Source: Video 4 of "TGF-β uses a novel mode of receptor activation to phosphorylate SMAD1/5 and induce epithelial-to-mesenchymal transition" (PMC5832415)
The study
The authors use mouse and human cell lines to ask which receptors TGF-β uses to cause SMAD1/5 phosphorylation, and what this arm of signalling does in cells.

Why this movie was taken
It is the medium-only condition of a set of three; the other two films show TGF-β, and TGF-β with the receptor inhibitor SB-431542. The cells are a clone of NIH-3T3 mouse fibroblasts stably expressing ACVR1-IPF, the receptor ACVR1 fused to a circularly permuted YFP and FKBP1A. The sensor is designed to be dim when the receptor is inactive and to fluoresce when FKBP1A is released from it. Single grey channel, live confocal, 37 °C, low serum, filmed for 3.5 h after medium was added. The methods give one z-stack every 15 min (a figure legend says 30 min; about 15 distinct frames fits 15 min). The frames are probably maximum projections, but this is not stated for the movie. No clock, scale bar or treatment label is visible; the condition comes from the file number and caption.

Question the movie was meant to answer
Does biosensor fluorescence change over time in cells given medium without ligand, and if so how much and where in the cell?

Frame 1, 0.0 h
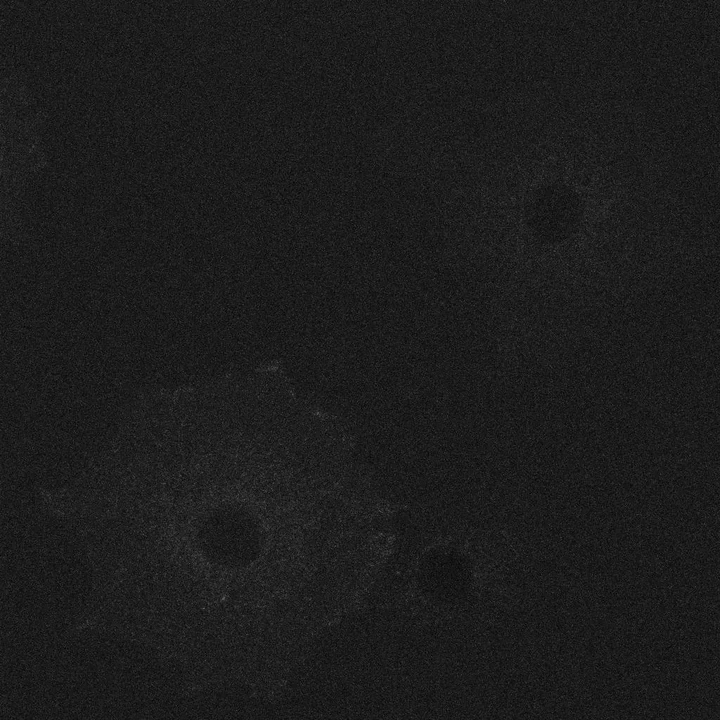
These fibroblasts carry ACVR1, a type I receptor kinase of the TGF-β/BMP family, built into a sensor of its own activation. In the resting receptor, FKBP1A sits on the juxtamembrane GS domain, shields it from phosphorylation and prevents leaky signalling (PMC7911104). From other work, ligand gathers type I and type II receptors into one complex, the GS domain is phosphorylated, FKBP1A lets go, and ACVR1 can phosphorylate SMAD1/5. In the sensor, that release should relieve strain on the circularly permuted YFP and let it fluoresce. Here the cells receive only medium, so the film asks how far the sensor drifts without added TGF-β.

At the start the sensor is almost entirely dim, as expected if most ACVR1 still holds FKBP1A. Two cells are recognisable by nuclei about as dark as the open medium, fitting a membrane protein kept out of the nucleoplasm. The large spread cell has a faint haze, strongest around its nucleus, probably receptor in the ER and Golgi, plus small brighter patches along its margins and a few puncta that may be ruffles and endosomes. The distant cell is fainter, perhaps because it expresses less sensor or is thinner. Beside the large cell, a small neighbour shows a faint rim around a roughly nucleus-sized core that is darker than the medium itself, so the core is probably a compact, sensor-poor body displacing the medium's own glow. The weak signal could be incomplete quenching, low basal activation or autofluorescence; one frame cannot separate them.

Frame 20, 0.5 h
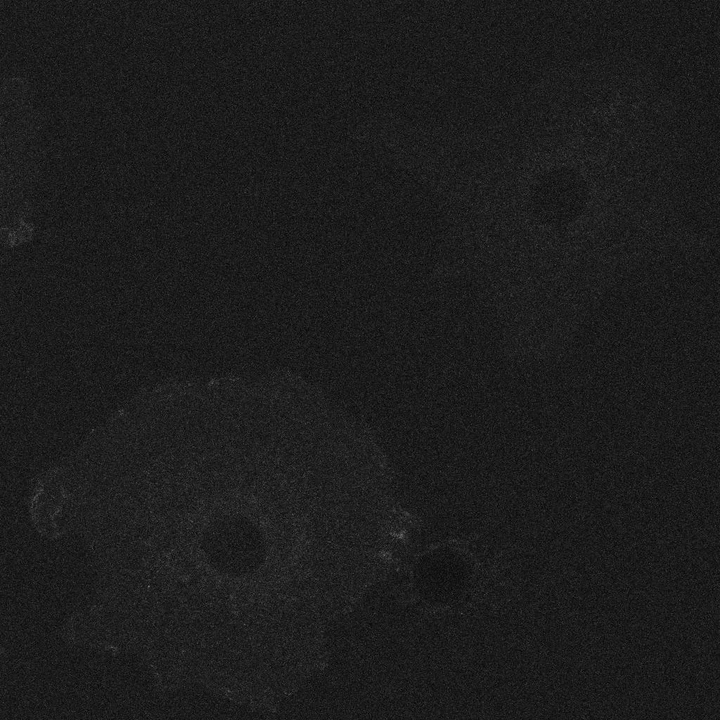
The fibroblasts keep remodelling their edges while the sensor stays dim, so half an hour in medium has caused no clear cell-wide release of FKBP1A from ACVR1. In the large cell, short bright stretches of margin appear and fade within one 15-min step: an upper-edge line and a lower patch are strong at about 0.3 h and weak now, while a looped fold has formed at the far side from its small neighbour. The margin facing that neighbour stays active throughout. This turnover supports the earlier guess of ruffles, probably actin-driven. A folded membrane stacks more receptor into each pixel, so it can brighten without more ACVR1 being active, although local activation is not excluded.

The cell at the field's border also gained a bright edge patch, which persists. The large cell's perinuclear haze looks flatter, perhaps because the cell has spread or focus has shifted; receptor redistribution is possible but unproven.

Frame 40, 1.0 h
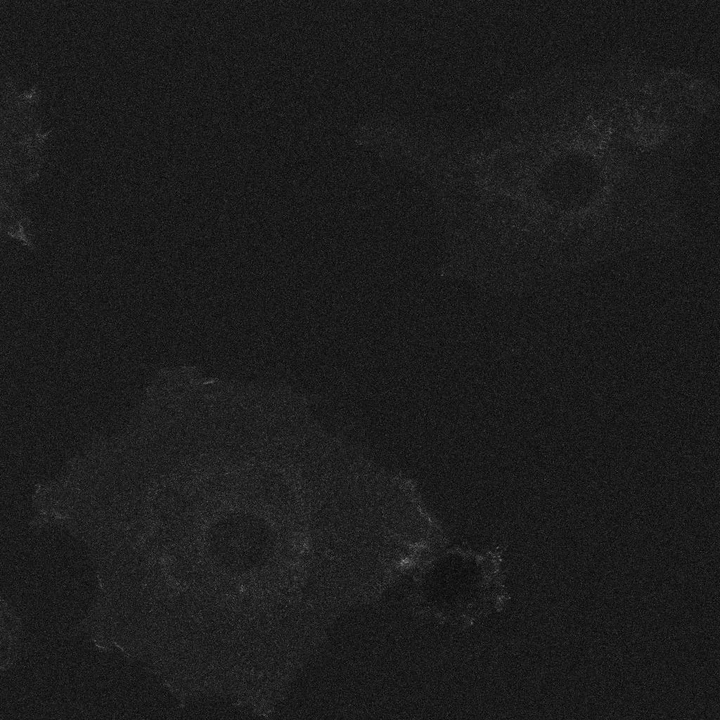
The large fibroblast's sensor brightens across its flat body without added ligand: from 0.5 to 1.0 h the sheet inside its ruffling margin rises about 1.5-fold above background, while its area hardly changes. Neither ruffles nor compaction easily explain that, so some ACVR1 may be losing FKBP1A, although more receptor in the membrane or a small focus change could do the same. The cell pushes its margin out toward the small neighbour, while its opposite lower flank draws in slightly. Thin bright edges flare around much of its outline at about 0.75 h, then mostly fade by 1.0 h, again fitting ruffles; the side facing the neighbour stays bright.

The small neighbour gains bright folds at about 0.75 h, replaced by puncta along its far edge, perhaps ruffle remnants, retraction tips or endocytic vesicles. The distant cell withdraws its lower sheet as its nucleus shifts the other way, and its perinuclear signal nearly doubles while its thin lamella barely brightens. Here compaction could pile up ER and Golgi receptor, though basal activation by residual serum or cell-made ligand remains possible. The large cell's perinuclear signal stands out again, now as a granular ring, so its earlier flattening was probably focus or thickness rather than lasting loss of receptor there.

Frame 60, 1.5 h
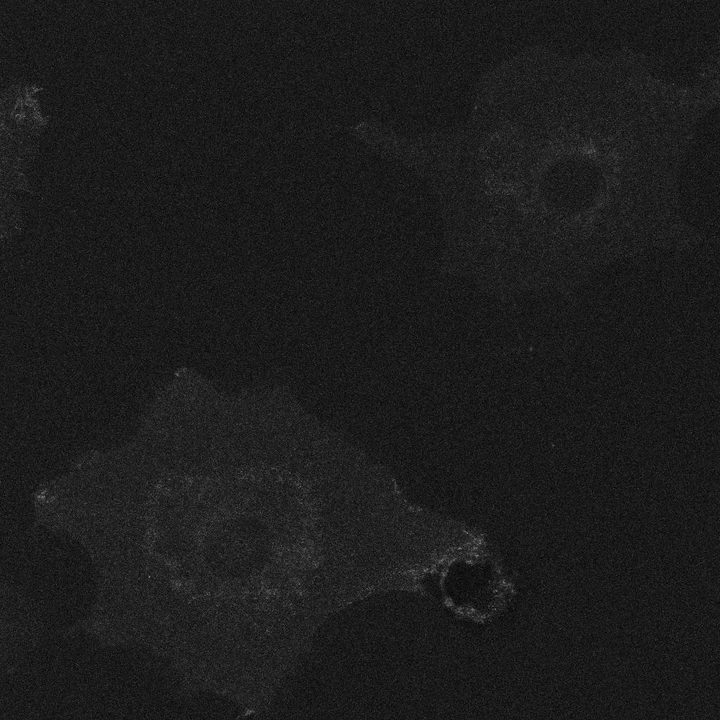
The two main fibroblasts keep brightening throughout their flat lamellae without added ligand, although the strongest local gain is where the large cell meets its small neighbour. From 1.0 to 1.5 h the large cell's lamella gains about a fifth and the distant cell's about a third above background. The distant cell does this while spreading a broad upper lamella, so compaction cannot account for it; basal ACVR1 activation, delivery of new receptor or focus could. Its perinuclear signal persists too, drawing in from the upper extension to a rim and patches beside the nucleus, probably Golgi or endosomes.

The large cell advances a tapering protrusion over the neighbour's upper side, its other margins turn concave between corners, and by 1.5 h a granular rim surrounds the neighbour's dark core. Stacked membranes or vesicles could explain this rim; contact-dependent activation is possible but untested. The core remains darker than the open medium, as a compact, sensor-poor body partly wrapped by the large cell's membrane would be.

The large cell's inner signal becomes a granular ring set away from its nucleus, probably ER, Golgi or endosomes. Ruffles at its corners flare at about 1.25 h, then mostly fade.

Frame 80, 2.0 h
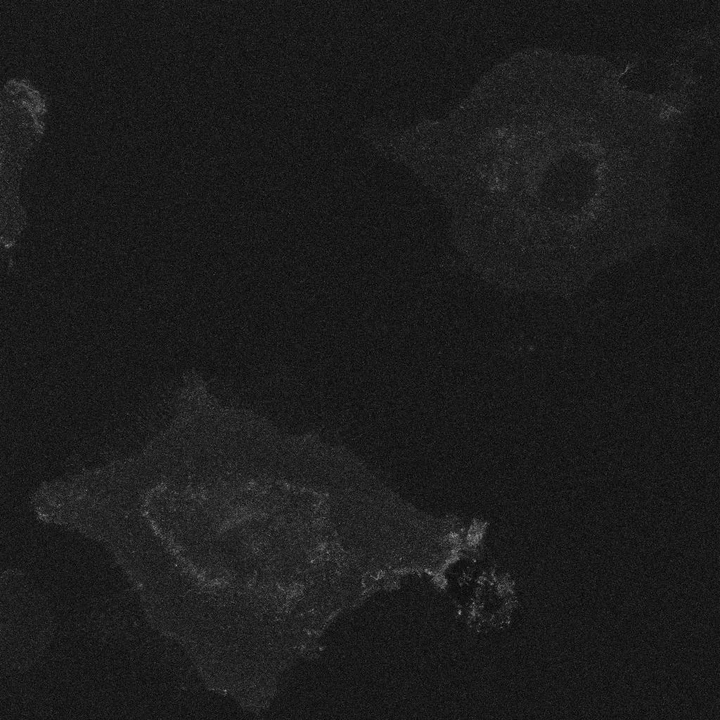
The large fibroblast is pulling its margins in and partly disengaging from its small neighbour, while the sensor rises across both main cells without ligand. From 1.5 to 2.0 h each flat lamella brightens about 1.4-fold above background. The large cell loses some 13% of its area, too little for compaction alone, and the distant cell shrinks by only about 5%. A parallel rise in two cells fits a shared cause, such as basal ACVR1 activation or receptor delivery, though focus is not excluded.

By about 1.75 h the granular rim has opened on the large cell's side; by 2.0 h a gap partly separates the cell's folded, bright tip from a cluster of puncta. The wrapping I suggested now looks unlikely: the neighbour is more probably a small cell or fragment with its own sensor-bearing membrane. Its dark core partly fills with puncta, perhaps through collapse or a change of focus.

The large cell's lower flank away from the neighbour also retracts, leaving its far corner tapered and a faint trace of membrane on the ground it left. Its inner ring sharpens as the nuclear outline blurs, so this could be ER, Golgi or endosomes, or a dorsal membrane fold.

The distant cell shortens its side protrusion, begins to leave bright puncta beyond its upper flank, and keeps a juxtanuclear patch, probably Golgi or endosomes.

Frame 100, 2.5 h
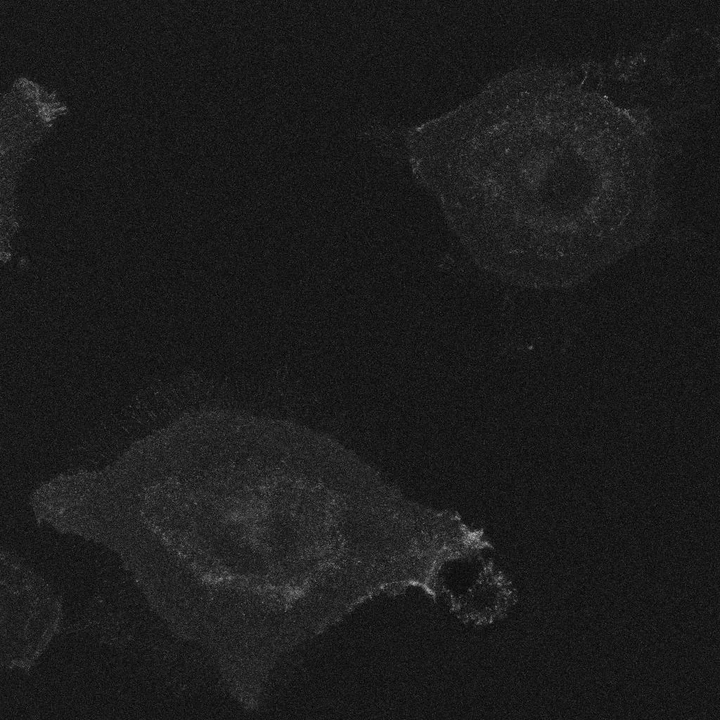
The fibroblasts withdraw their margins while the sensor goes on rising through their bodies, not just at edges, so medium alone is compatible with some general ACVR1 activation. The large cell's lamella gains about another fifth above background. It loses its upper corner by about 2.25 h, and fine radial threads already lie outside that smoothed edge, clearer by 2.5 h. These are probably retraction fibres, membrane tethers still held by adhesions; their faint signal suggests some receptor is in the plasma membrane. Its lower corner also narrows to a tail.

The distant cell dims slightly at 2.25 h, then rounds up by 2.5 h, leaving faint remnants beyond its old corners. In that one step its lamella, edges and granular perinuclear signal all brighten, the lamella about 1.5-fold, while its area hardly changes and a speck it left on the substrate stays equally bright. Rounding may thicken it, but a simple gain in detection is unlikely; receptor delivery or basal activation are possible.

The large cell's bright tip again borders the puncta, enclosing a dark gap, so the disengagement I described was not sustained. The gap is darker than open medium, so it is probably a compact, sensor-poor body rather than bare substrate. The large cell's inner ring blurs except along its lower arc, leaving organelle or dorsal fold unresolved.

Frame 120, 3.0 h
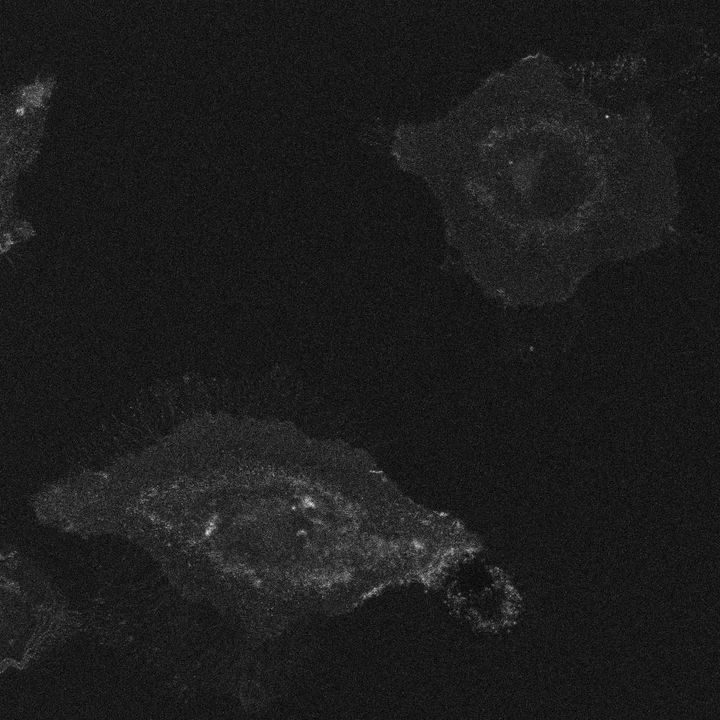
The large fibroblast releases its lower tail and becomes narrower, and the sensor shows its clearest internal gain so far without ligand. The tail still holds at about 2.75 h, but by 3.0 h its flank has pulled in, leaving a faint remnant that is probably membrane still stuck to the substrate. This abrupt loss suggests that adhesions failed under actomyosin tension.

As this happens, the ring around the cell's centre sharpens, and compact bright patches appear inside it only at 3.0 h, about twice as bright as anything there before. They could be dorsal folds, Golgi or receptor-carrying endosomes. Thickening and membrane recovery may concentrate ACVR1 there, although some local loss of FKBP1A remains possible.

The distant cell reverses its rounding, pushing out blunt lobes, yet its lamella and perinuclear ring keep the brightness gained earlier and its lamella adds slightly more. That argues against rounding as the cause of its earlier rise. Two cells with opposite shape changes thus brighten in parallel, which points to a cause they share, such as basal release of FKBP1A by residual or cell-made ligand, or receptor synthesis, with geometry and trafficking adding local detail. The border cells also rework their edges, one forming parallel folds.

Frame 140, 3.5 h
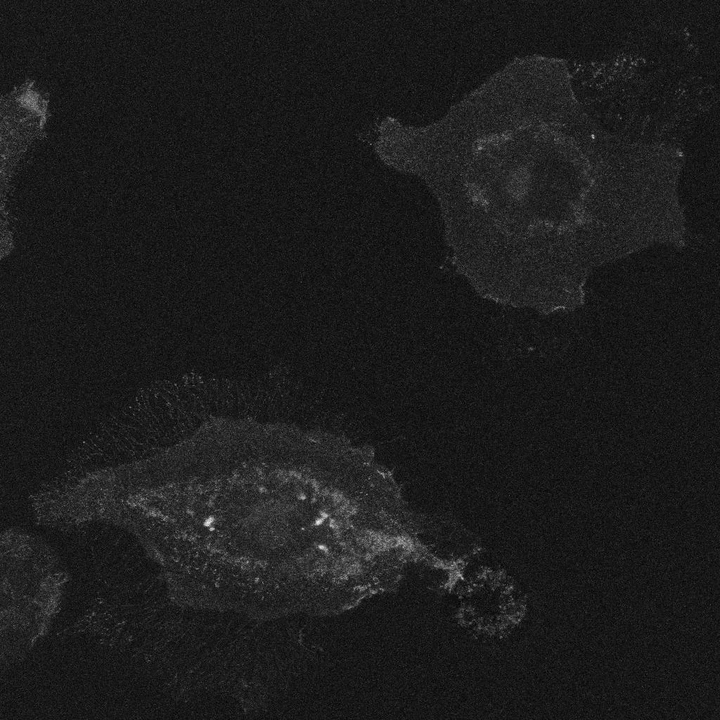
The large fibroblast draws most of its front back from the small neighbour, but remains tethered, and its sensor stays bright without ligand. The contact is a broad, folded tip at about 3.25 h; by 3.5 h it is a thin stalk ending in a tuft at the granular ring, with fine threads beside it. Adhesion probably holds there while actomyosin pulls the body in. More threads cover the ground its lower flank has left, fitting retraction fibres.

The compact patches beside its nucleus rearrange but remain, outlasting most marginal ruffles. That favours endosomes or Golgi over brief dorsal folds, so receptor trafficking is a likely source, though local release of FKBP1A is still possible.

The distant cell hollows its upper flank, leaving puncta and threads, and extends its side lobe while its lamella brightens by about a further 30% at constant area; the large cell's lamella has nearly levelled off. Over 3.5 h, then, medium alone brings a cell-wide rise of roughly four- to fivefold above background in both flat lamellae, with stronger perinuclear and contact gains in the large cell. A substrate-bound speck stays nearly steady from 2.25 h, while the distant lamella more than doubles, so the late rise is not simply a gain in detection. Basal activation and accumulating receptor remain unseparated.

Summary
ACVR1 is a type I receptor kinase that FKBP1A holds inactive. The sensor should brighten when FKBP1A leaves, but its signal also follows receptor amount, membrane folding and trafficking. At 0.0 h the fibroblasts are barely visible, with dark nuclei. By 1.0 h ruffles have flared and faded, the large cell reaches its small neighbour, and its flat body is already brighter. From 2.0 to 2.5 h the large cell withdraws its margins, leaving probable retraction fibres. It releases its lower tail by 3.0 h, when compact internal patches appear, and by 3.5 h it is narrow and tethered to the neighbour by a stalk. The distant cell spreads, rounds up after 2.25 h, then extends lobes.

Both main cells brighten steadily and in parallel through these different shape changes. The distant cell ends with much the same area as at 1.0 h, so compaction cannot explain its rise.

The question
Yes: fluorescence rises without ligand, across whole cells. Above background, the large cell's flat lamella rises about 4.7-fold and the distant cell's about 4.6-fold over 3.5 h; because both start close to background, these folds are rough. The brightest places are the folded contact (from 1.75 h) and the large cell's perinuclear patches (3.0–3.5 h).

The companion films set the scale, with one field each. With TGF-β, a bright cell cluster also rises about 4.7-fold, but from a three times higher start, so its absolute gain is about three times larger; a faint cell there rises only about 1.6-fold. With TGF-β plus SB-431542, a cell pair rises about 1.4-fold. Medium alone is therefore far below TGF-β in absolute signal but not in fold, and above the inhibitor film. Differences in sensor expression between fields limit this comparison.

The cause is unresolved: basal FKBP1A release, receptor synthesis or trafficking, or partly focus, since the large cell's nucleus also becomes less distinct. A steady substrate speck argues against a simple gain in detection after 2.25 h. A receptor-amount control is needed.

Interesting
1. SB-431542 targets the type I receptors ALK4, ALK5 and ALK7 (PMC3546992), not ACVR1 itself, and wild-type ACVR1 can be activated by ACVR1B/C (ALK4/7) in response to activin (PMC8280795). The steeper rise here than in the inhibitor film could therefore mean that residual serum or cell-made ligand activates the sensor. Confidence is low with one field per condition. Test with SB-431542 or a ligand trap in medium alone, alongside a sensor that cannot release FKBP1A.

2. The distant cell leaves a bright speck by 1.5 h that stays in place to 3.5 h, and puncta lie among the threads left by both main cells. The speck brightens until 2.25 h, then holds. They could be membrane remnants or migrasomes, vesicles that grow on the tips or intersections of retraction fibres (PMC5674152), carrying ACVR1 out of the cell. Retraction fibres are likely; migrasomes are a guess. Test with TSPAN4 labelling and electron microscopy.

3. The large cell's compact patches appear as its tail releases and persist to 3.5 h. Tail retraction may drive endocytosis of receptor, but one event cannot show cause, and lysosomal autofluorescence is possible. Confidence is low to moderate. Test with RAB5, LAMP1 and Golgi markers, dynamin inhibition and sensor-free cells.

4. The small neighbour, whose core is darker than the medium from the start, becomes a granular ring yet stays tethered as the large cell retreats. It could be a dying cell, or a fragment gripped by adhesion. Attachment is fairly clear by 3.5 h; identity is not. Test with DNA and annexin V staining, an N-cadherin label and mixed differently labelled cells.

